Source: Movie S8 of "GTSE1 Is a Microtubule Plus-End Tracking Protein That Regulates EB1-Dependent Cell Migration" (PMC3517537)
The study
The authors tag GTSE1, a protein earlier seen along interphase microtubules, with GFP in cultured human cells. They study where it sits on microtubules, what controls this, and whether it matters for cell migration and focal adhesions.

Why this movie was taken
To follow GTSE1 in living cells as they enter mitosis. Human U2OS cells stably express GTSE1-GFP and EB3-mCherry (a marker of growing microtubule plus ends); DNA is stained with Hoechst. No depletion or drug treatment is mentioned. Two panels show the same field: left, one channel in grey, probably GTSE1-GFP; right, red, probably EB3-mCherry, with DNA in white. The panels are unlabelled, so this assignment is inferred. Short time-lapse movies were taken every 3 min and stitched together, so time is not continuous; the interval within each short movie is not given and no clock is printed. Widefield imaging at 37 °C. Scale bar 10 µm.

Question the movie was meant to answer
Where is GTSE1-GFP relative to microtubule plus ends as a cell enters mitosis, and does this change over time compared with EB3?

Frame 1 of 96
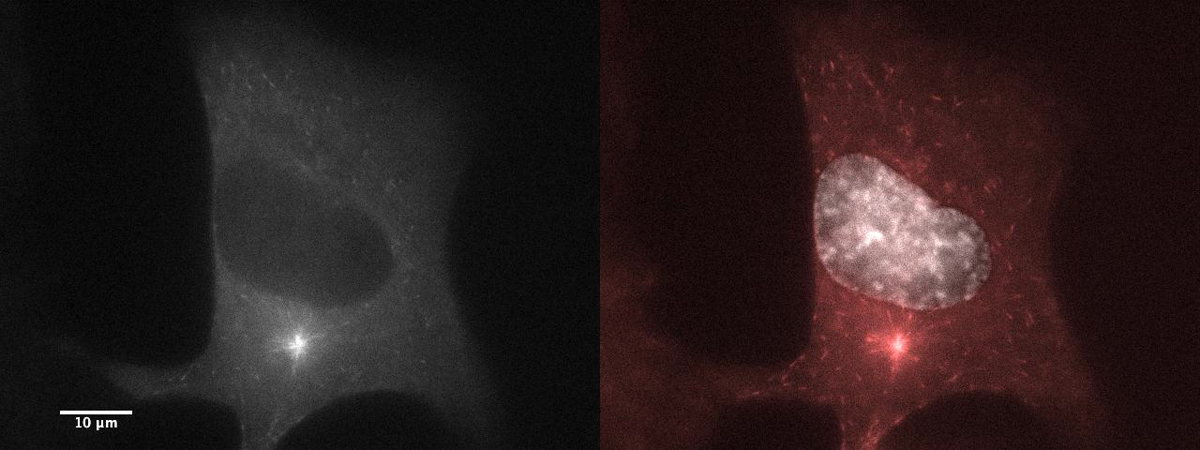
This U2OS cell organises its microtubules from the centrosome beside the nucleus: minus ends are mostly anchored there, while plus ends grow outward and explore the cytoplasm. EB proteins recognise the freshly added tubulin at a growing end and leave it as the lattice matures, so EB3-mCherry marks each growing end as a short comet. EB proteins also recruit many other plus-end proteins. If GTSE1 depends on such recruitment, it should share these comets unless something changes its binding; mitotic kinases such as Cdk1 are plausible candidates. Comparing both proteins through mitotic entry tests whether GTSE1 changes while microtubule growth continues.

The cell is still before nuclear envelope breakdown, probably in G2 or very early prophase. It remains spread with long extensions, and GTSE1-GFP (assuming the inferred panel assignment) is kept out of a sharply bounded nucleus, so the envelope is still a working barrier. The chromatin is mottled but not resolved into chromosomes, so condensation has at most begun. Both proteins concentrate in one aster, so any duplicated centrosomes have not visibly separated. EB3 comets fill the cytoplasm, and GTSE1 forms similar but fainter short streaks, consistent with its presence at growing ends; a still cannot show that it tracks them.

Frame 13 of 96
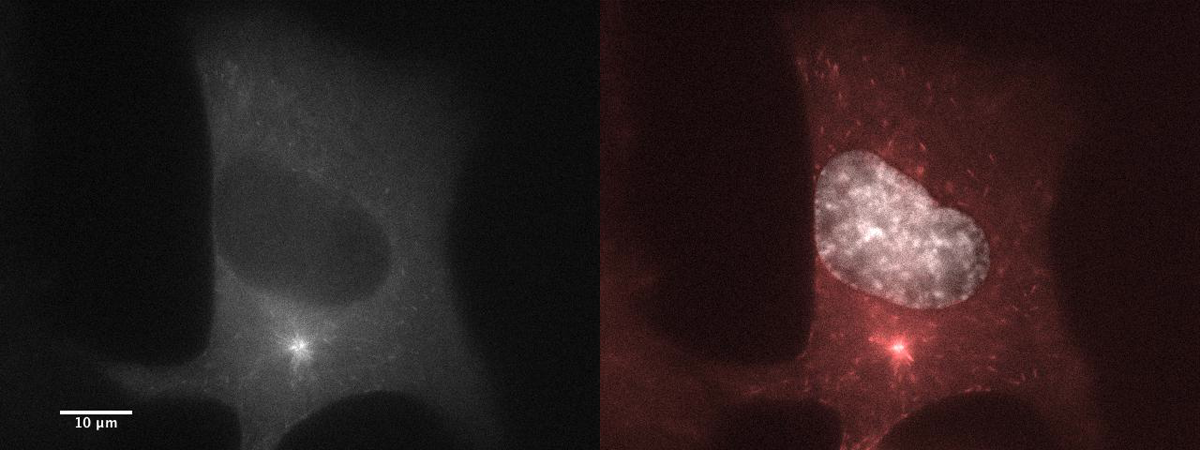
The cell is still before nuclear envelope breakdown while its microtubules keep turning over. The single aster stays beside the nucleus, but the EB3 comets around it form a new pattern in each view, as expected when growing ends advance and then lose EB3 as growth stops, and new ones start from the centrosome. The chromatin shows no clear further condensation, GTSE1 stays excluded from the nucleus, and the cell remains spread.

GTSE1 streaks persist among the EB3 comets at first, then look weaker in the peripheral cytoplasm by the end, where many EB3 comets are still distinct; GTSE1 at the aster remains strong. This could be the start of reduced GTSE1 binding to growing ends, perhaps through rising mitotic kinase activity. The change is small, though, and GFP bleaching or a focus shift could also hide these faint streaks, so loss from plus ends is not yet established.

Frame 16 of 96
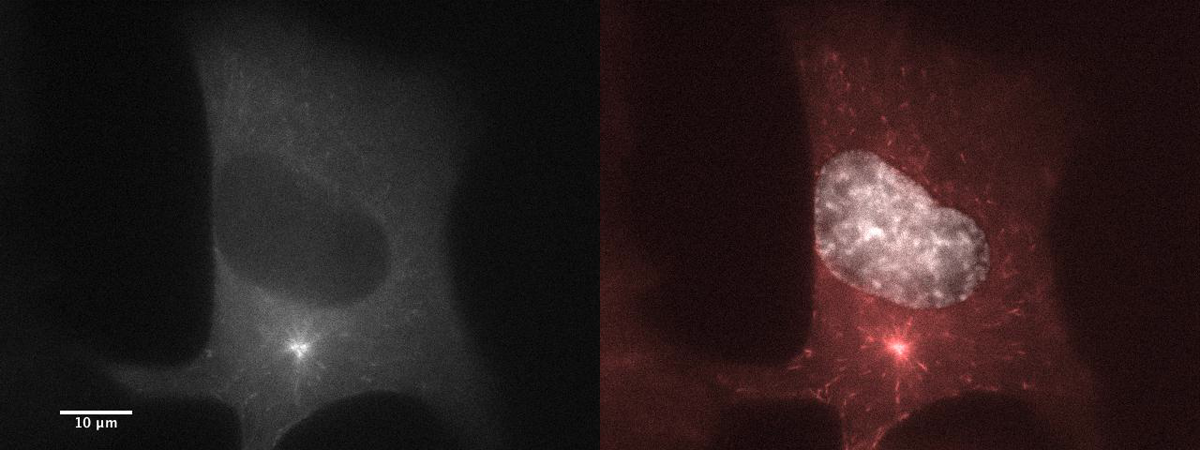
The microtubules are growing outward from the centrosome, and individual growing ends can now be followed. One EB3 comet on the side of the aster facing away from the nucleus advances about 2 µm across successive views, and others extend radially, one toward the nucleus. This ordered advance fits tubulin addition at plus ends, with EB3 leaving the older lattice behind; without a clock, no growth rate can be given.

GTSE1 streaks lie on the EB3 comets in the cytoplasm beside the nucleus, in the cell extensions and along the radial arms of the aster, and this match holds in each new view as the comets change position. GTSE1 therefore accompanies growing ends, rather than only decorating older lattice. Its signal at the comets is still about a fifth lower than in the first views, while EB3 at the same comets and GTSE1 in the bulk cytoplasm stay level, so bleaching or defocus explains this poorly. A slow early loss is possible, but the change is small. The chromatin looks unchanged, and the nucleus still excludes GTSE1, so the envelope remains intact.

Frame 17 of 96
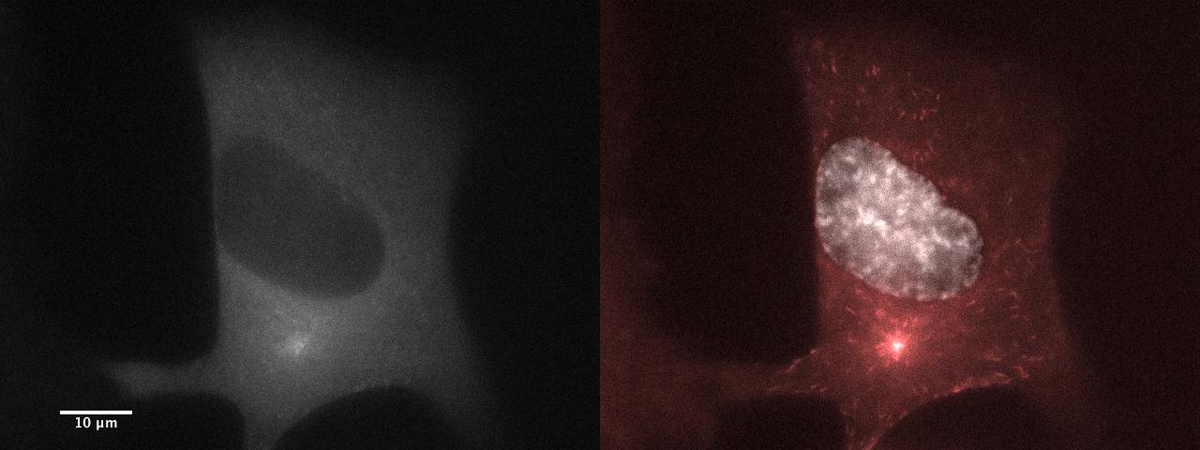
GTSE1 now partly leaves the growing microtubule ends while those ends keep growing. Its signal on EB3 comets falls by roughly 40% from just before, and its radial arms at the aster lose somewhat more, leaving a weaker central spot and mostly diffuse cytoplasm. EB3 on the same comets barely changes, and it still marks a strong aster and distinct comets out to the cell edges, so a focus change cannot account for the loss. The cytoplasm keeps plenty of GTSE1, so release into the soluble pool fits better than degradation or bleaching. Rising mitotic kinase activity, perhaps Cdk1, probably weakens its binding to EB proteins or to the lattice. Later views must show whether the loss lasts.

The nucleus has shifted 1–2 µm, partly away from the aster, in one step, so this is probably a splice across minutes, not a sudden switch. The nucleus still excludes GTSE1 and its chromatin is at most slightly coarser, with no resolved chromosomes, so the change precedes envelope breakdown.

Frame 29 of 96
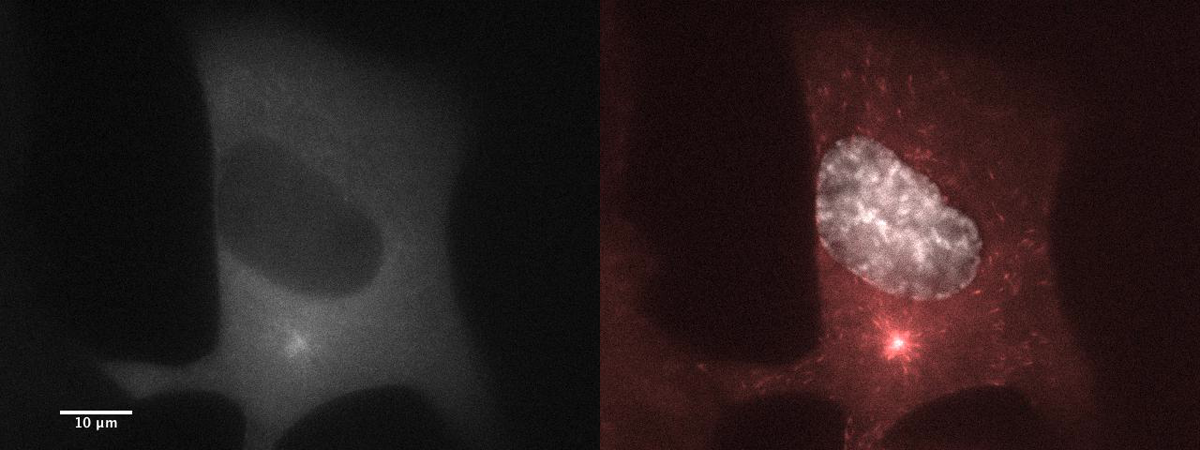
The cell holds GTSE1 in a reduced-binding state while microtubules go on growing, but the protein has not left the growing ends. The EB3 comets form a new pattern in each view, and by the end EB3 marks a sharp, many-armed aster. GTSE1 there keeps a weak spot with short, faint rays that coincide with the EB3 arms, at roughly half their earlier strength relative to EB3. Since EB3 comets are as strong as before, defocus is a poor explanation for the loss. Cytoplasmic GTSE1 stays about as bright, so bleaching or degradation also fits poorly.

The faint streaks left in the cytoplasm also sit on EB3 comets, so much of the residual binding is probably at plus ends. The loss does not clearly deepen here, so most of the drop probably occurred during the unfilmed gap. A mitotic kinase lowering GTSE1's affinity for part of the pool, while sparing EB3, remains a plausible guess.

The nucleus stays put, supporting a splice as the cause of its earlier jump. It still excludes GTSE1, its chromatin is not clearly more condensed, and the centrosomes have not visibly separated.

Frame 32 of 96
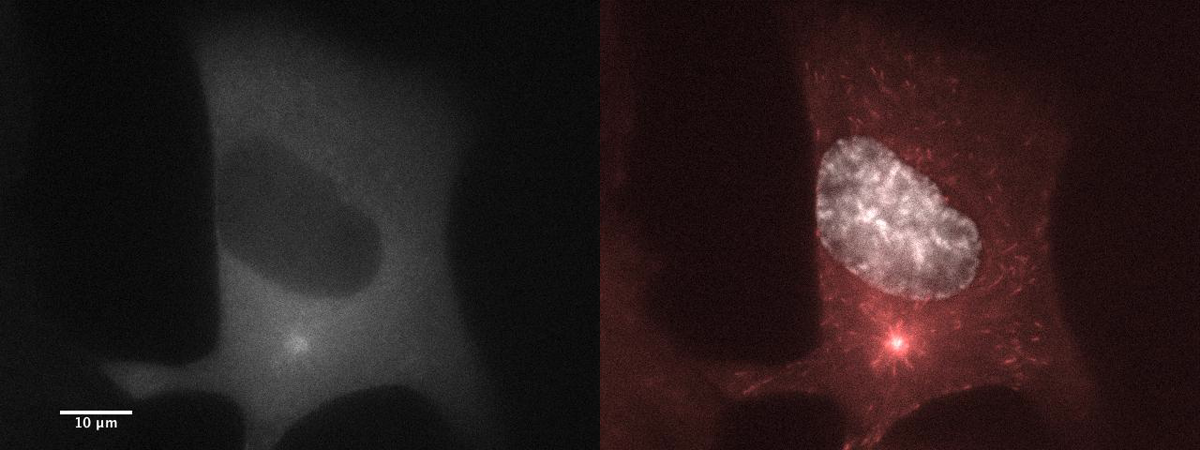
The centrosome's microtubules keep growing in all directions, so the machinery that adds tubulin and loads EB3 is working normally while GTSE1 binding stays reduced. A group of EB3 comets on the side of the aster away from the nucleus moves outward by a little under 1 µm per view, and another group advances toward the nucleus. Comets also remain abundant out to the cell edges and in the lower extensions.

GTSE1 still follows these ends weakly: short faint arms around its central spot match the EB3 arms in each view, at about half the strength seen at the start. A remnant therefore stays on growing ends, so the release so far is partial rather than all-or-none. Any further decline during these views is within the noise. The central spot could be GTSE1 on the crowded microtubules or the centrosome, or simply thicker cytoplasm there.

The nucleus still excludes GTSE1, and its chromatin is unchanged, so envelope breakdown has not begun.

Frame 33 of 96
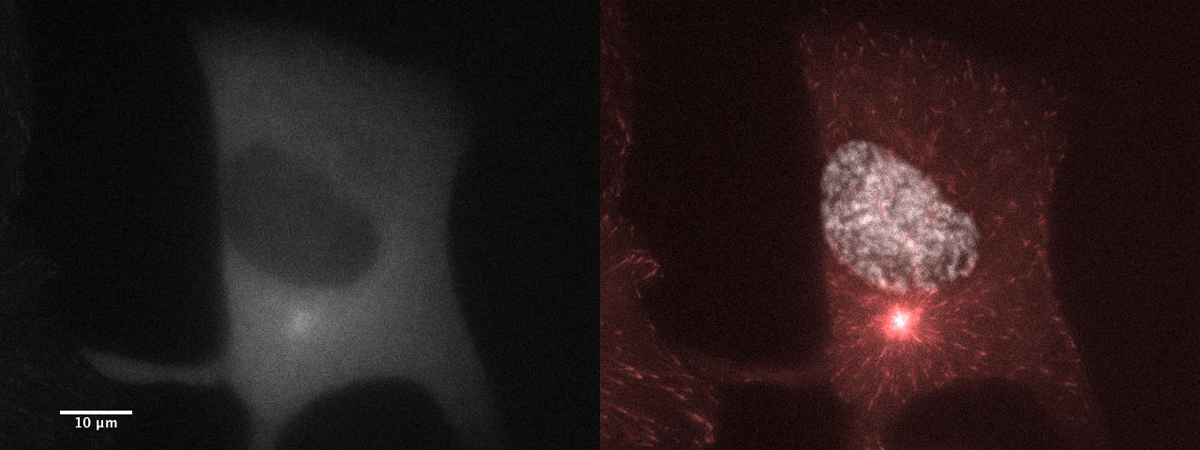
The cell has moved clearly into prophase: its chromatin has condensed from broad patches into fine, short threads throughout the nucleus, probably through condensin activity as mitotic kinases rise. This and the other changes arrive in one step, so they probably span another unfilmed gap.

GTSE1 loses most of what it still held on growing ends. Its signal on EB3 comets falls by about half again, to roughly a quarter of its starting level relative to EB3, and its short aster arms vanish, leaving a weak central spot. The loss therefore deepens together with visible condensation, as expected if rising mitotic kinase activity drives both. Neighbouring cells, presumably in interphase, show GTSE1 fibres on their EB3 comets although they contain far less GTSE1, which strengthens the case for cell-cycle-linked release.

The centrosome now carries a larger, denser EB3 aster, and more comets are distinct across the cell, as expected if maturation (typically Plk1-driven recruitment of γ-tubulin) is raising nucleation, though a new focal plane may sharpen them. The aster sits about 3 µm from its earlier position and closer to the nucleus, with no resolved second pole. The side extension has narrowed, perhaps as adhesion weakens before rounding. GTSE1 is still excluded from the nucleus, so this precedes envelope breakdown.

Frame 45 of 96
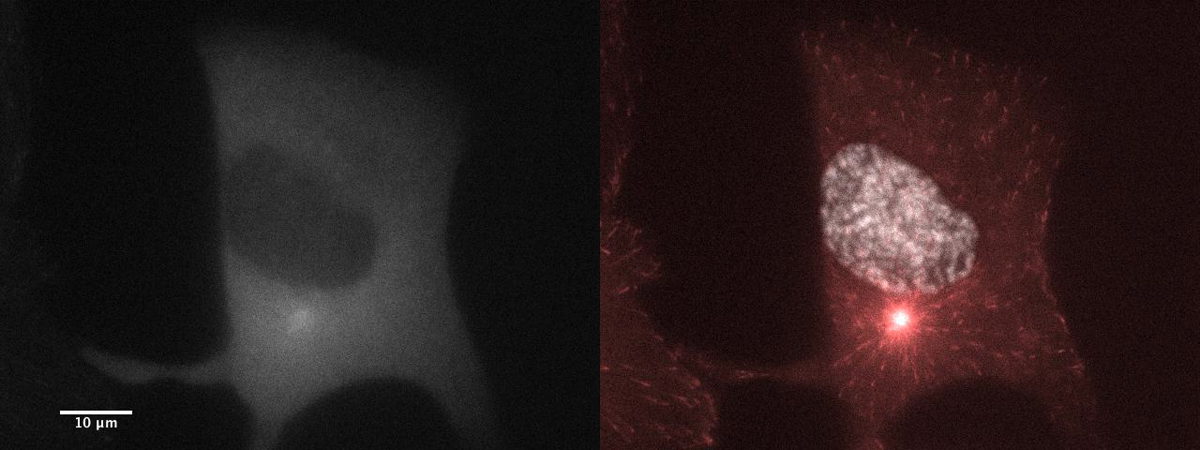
The prophase cell keeps producing and growing microtubules from its centrosome without advancing visibly toward envelope breakdown. EB3 comets around the aster and along the cell edges rearrange from view to view, while the aster's core stays put. Growth and EB3 loading therefore continue, with no clear GTSE1 arms alongside: GTSE1 remains diffuse in the cytoplasm with only a weak central spot and a barely detectable trace on comets. This fits a sustained low-affinity state, probably kept by kinase phosphorylation, rather than a brief loss.

The neighbours, presumably in interphase, keep faint GTSE1 on their EB3 comets through this stretch. Their fibres dim somewhat, but their EB3 comets dim too, as slight focus drift would cause. Despite far less GTSE1 overall, they show at least as much on each comet as this cell does, so detection limits alone do not explain the prophase cell's loss.

The condensed chromatin threads and nuclear position barely change, suggesting one short continuous recording, too brief for visible condensation. GTSE1 remains outside the nucleus, and no second spindle pole is resolved.

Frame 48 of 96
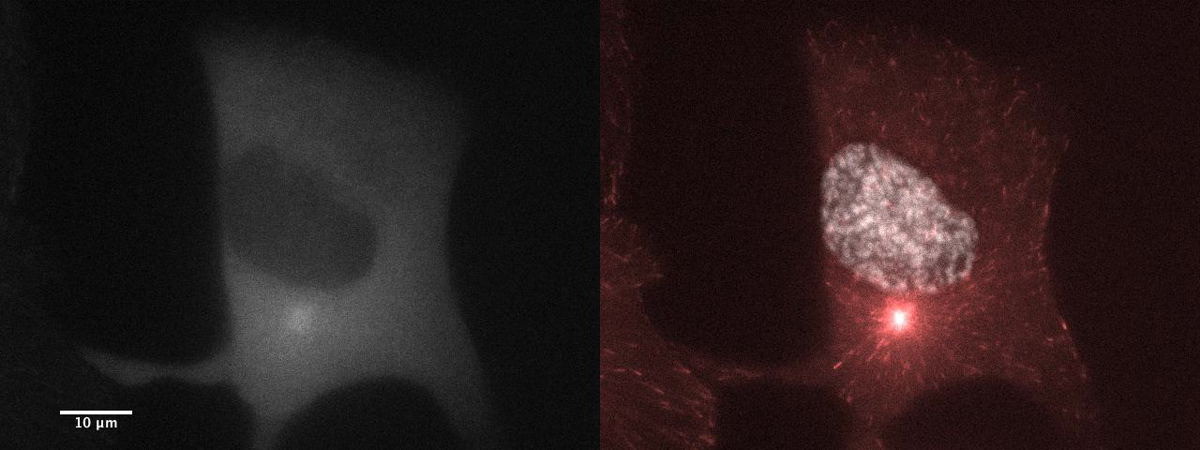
Individual microtubules go on growing from the prophase centrosome, and EB3 keeps loading onto their plus ends while GTSE1 does not visibly follow. One EB3 comet, far out on the side of the aster away from the nucleus, seems to advance outward by somewhat under 1 µm per view. Another creeps along the cell's concave edge, where the growing end is probably guided by the cortex. GTSE1 shows no moving streak in either place, only diffuse cytoplasmic signal and the weak central spot. Because the EB3 comets are in focus there, defocus is unlikely to explain the difference, though GTSE1 streaks fainter than the diffuse background could still be missed.

The condensed chromatin, nuclear position and single resolved aster are unchanged, and the nucleus still excludes GTSE1. Little time has probably passed, so GTSE1's low binding looks like a steady state here, with the envelope still intact.

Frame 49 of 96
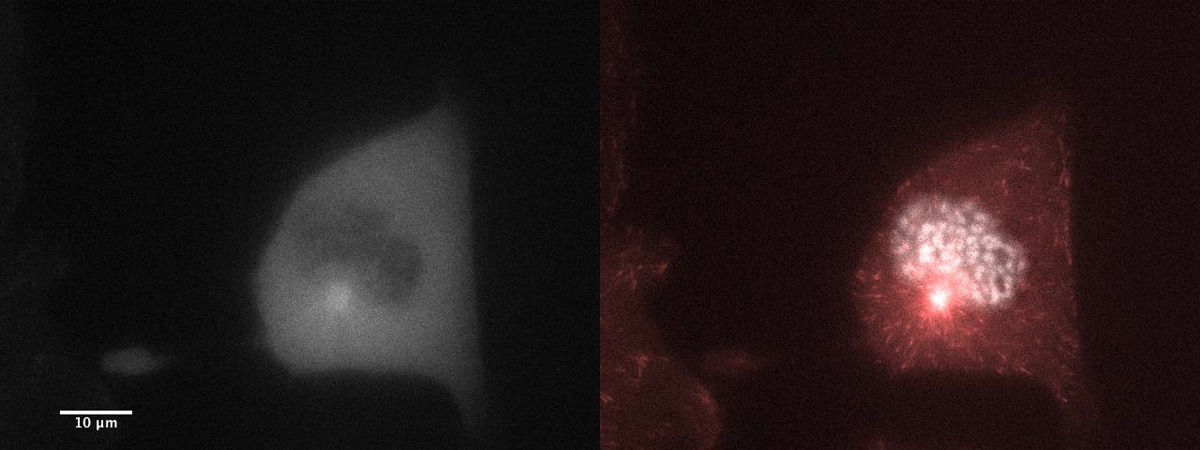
The cell has entered late prophase and is rounding up. Its chromatin has coarsened from fine threads into thick, separate clumps, consistent with continued condensin-driven compaction of chromosomes, and the nucleus looks about a quarter smaller in outline. The cell's footprint has shrunk by roughly 40%, mostly by retraction on the side of the thin extension, which survives mainly as an isolated bulge, probably a retraction remnant. Adhesion disassembly and rising cortical tension would explain this. The whole step probably spans another unfilmed gap.

The nucleus has moved about 8–9 µm away from the retracting side, as if carried by the withdrawing cell body while neighbouring cells stay in place. The centrosome has moved about 6 µm with it and now lies against or over its edge, perhaps drawn there by dynein on the envelope, though rounding alone could bring them together. It still carries a dense EB3 aster, and comets reach the cortex. GTSE1 again shows no clear matching arms or streaks, only diffuse signal and a somewhat brighter central spot, so its low binding persists as mitosis advances.

GTSE1's nuclear shadow is shallower and less sharp. The envelope may be starting to leak, but thicker cytoplasm above and below the nucleus would look the same in widefield, so breakdown is not established.

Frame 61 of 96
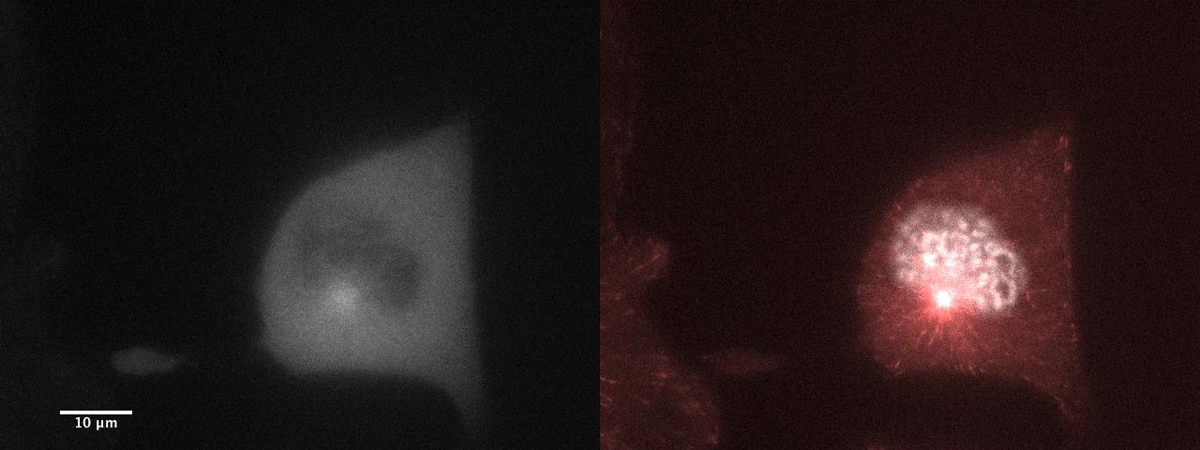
The cell goes on rounding in late prophase, with its nuclear envelope probably still intact. Its upper corner retracts by 2–3 µm, and the detached-looking bulge creeps about 1.5 µm toward the body, as if reeled in along a thin, still-attached retraction fibre. The nucleus slides about 0.7 µm toward the lower side of the cell, away from the retracting corner, so it may be pushed by the incoming cortex or pulled by dynein. The centrosome shifts less, by roughly half a micrometre along the nuclear edge, so the nucleus settles further around it. No second pole is resolved.

Microtubules still grow: EB3 comets rearrange around the aster and along the cell edges. Those in the upper cytoplasm become sparser or fainter, which could be focus, bleaching or fewer long microtubules. GTSE1 again shows no clear matching streaks. Its central spot stays with the EB3 aster core, so it more likely reflects centrosome-associated GTSE1 than thick cytoplasm alone.

GTSE1's nuclear shadow does not fade further, weakening my suggestion of a leaking envelope. The chromatin clumps still surround two round gaps, probably nucleoli not yet dispersed.

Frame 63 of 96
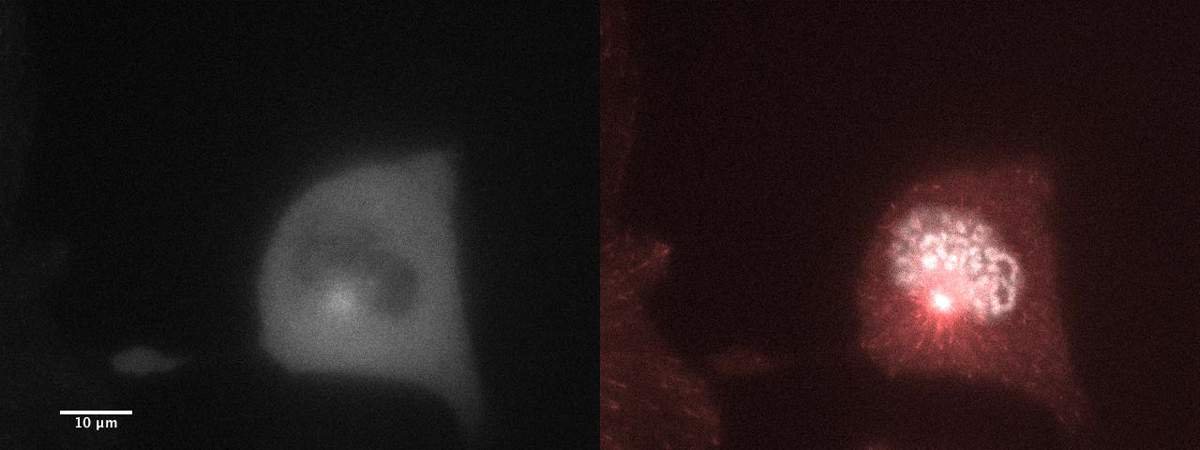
The rounding cell gives up one of its remaining corners in a sudden step, probably because the adhesion or retraction fibre holding it released and the tensed cortex recoiled. The upper corner barely moves at first, then pulls in by about 3 µm between two successive views, and the adjoining concave edge slackens inward by about 2 µm; the lower corner stays extended. The bulge and neighbouring cells hold their positions, which favours real recoil over a splice across minutes. The newly freed edge looks softer and its EB3 comets fainter, perhaps because it has lifted out of focus.

The nucleus shifts away from the released corner by about half a micrometre, as if pushed or no longer pulled from that side. Its chromatin clumps and probable nucleoli persist, and GTSE1's nuclear shadow remains, so envelope breakdown is still not evident. EB3 comets keep radiating from the single resolved aster, while GTSE1 shows only diffuse signal and its central spot: losing an attachment does not visibly alter its low binding.

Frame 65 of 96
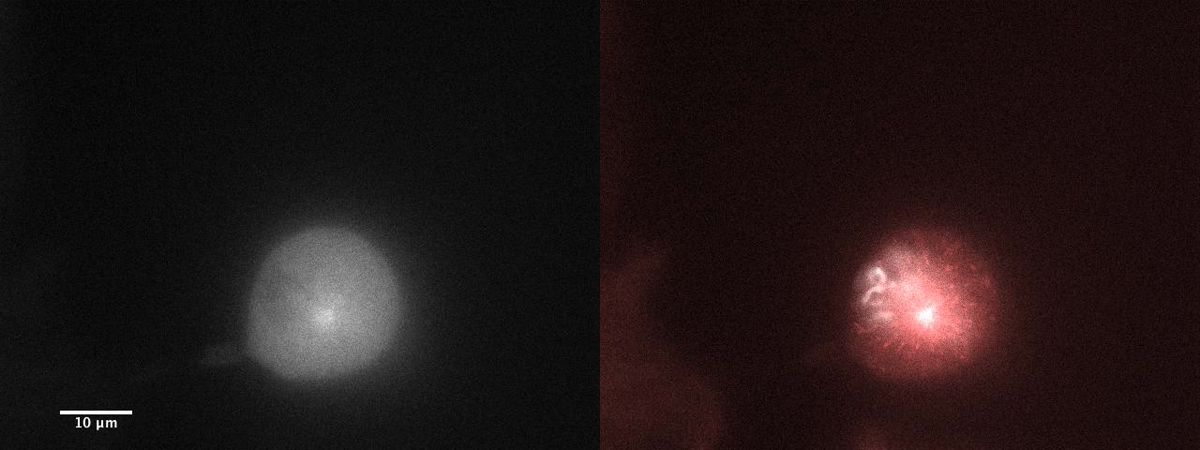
The cell has rounded into a near-sphere about 22 µm across, the shape that rising cortical tension and hydrostatic pressure typically produce at mitotic entry. Its upper corner first retracts further, and the nucleus shifts by somewhat under 1 µm away from it. Then, in one step and probably across another unfilmed gap, the body is round except for one blunt lower corner facing the bulge, which now lies beside it; a retraction fibre probably still tethers the cell there.

The nuclear envelope may now be breaking down. GTSE1's clear nuclear shadow has shrunk to a faint dim patch over the chromatin, as expected if soluble GTSE1 is entering the nuclear space. This is not proof: the blurred neighbours indicate a higher focal plane, and the thicker cell adds out-of-focus cytoplasmic signal. Chromosomes at one edge resolve as distinct curved threads, while the rest are blurred.

The EB3 aster now sits near the cell centre, still sending comets outward, with no second pole resolved. GTSE1's spot at its core is brighter, but only about as much as the surrounding thicker cytoplasm, so this does not show extra recruitment. No clear matching arms appear, so GTSE1 shows no recovery at growing ends.

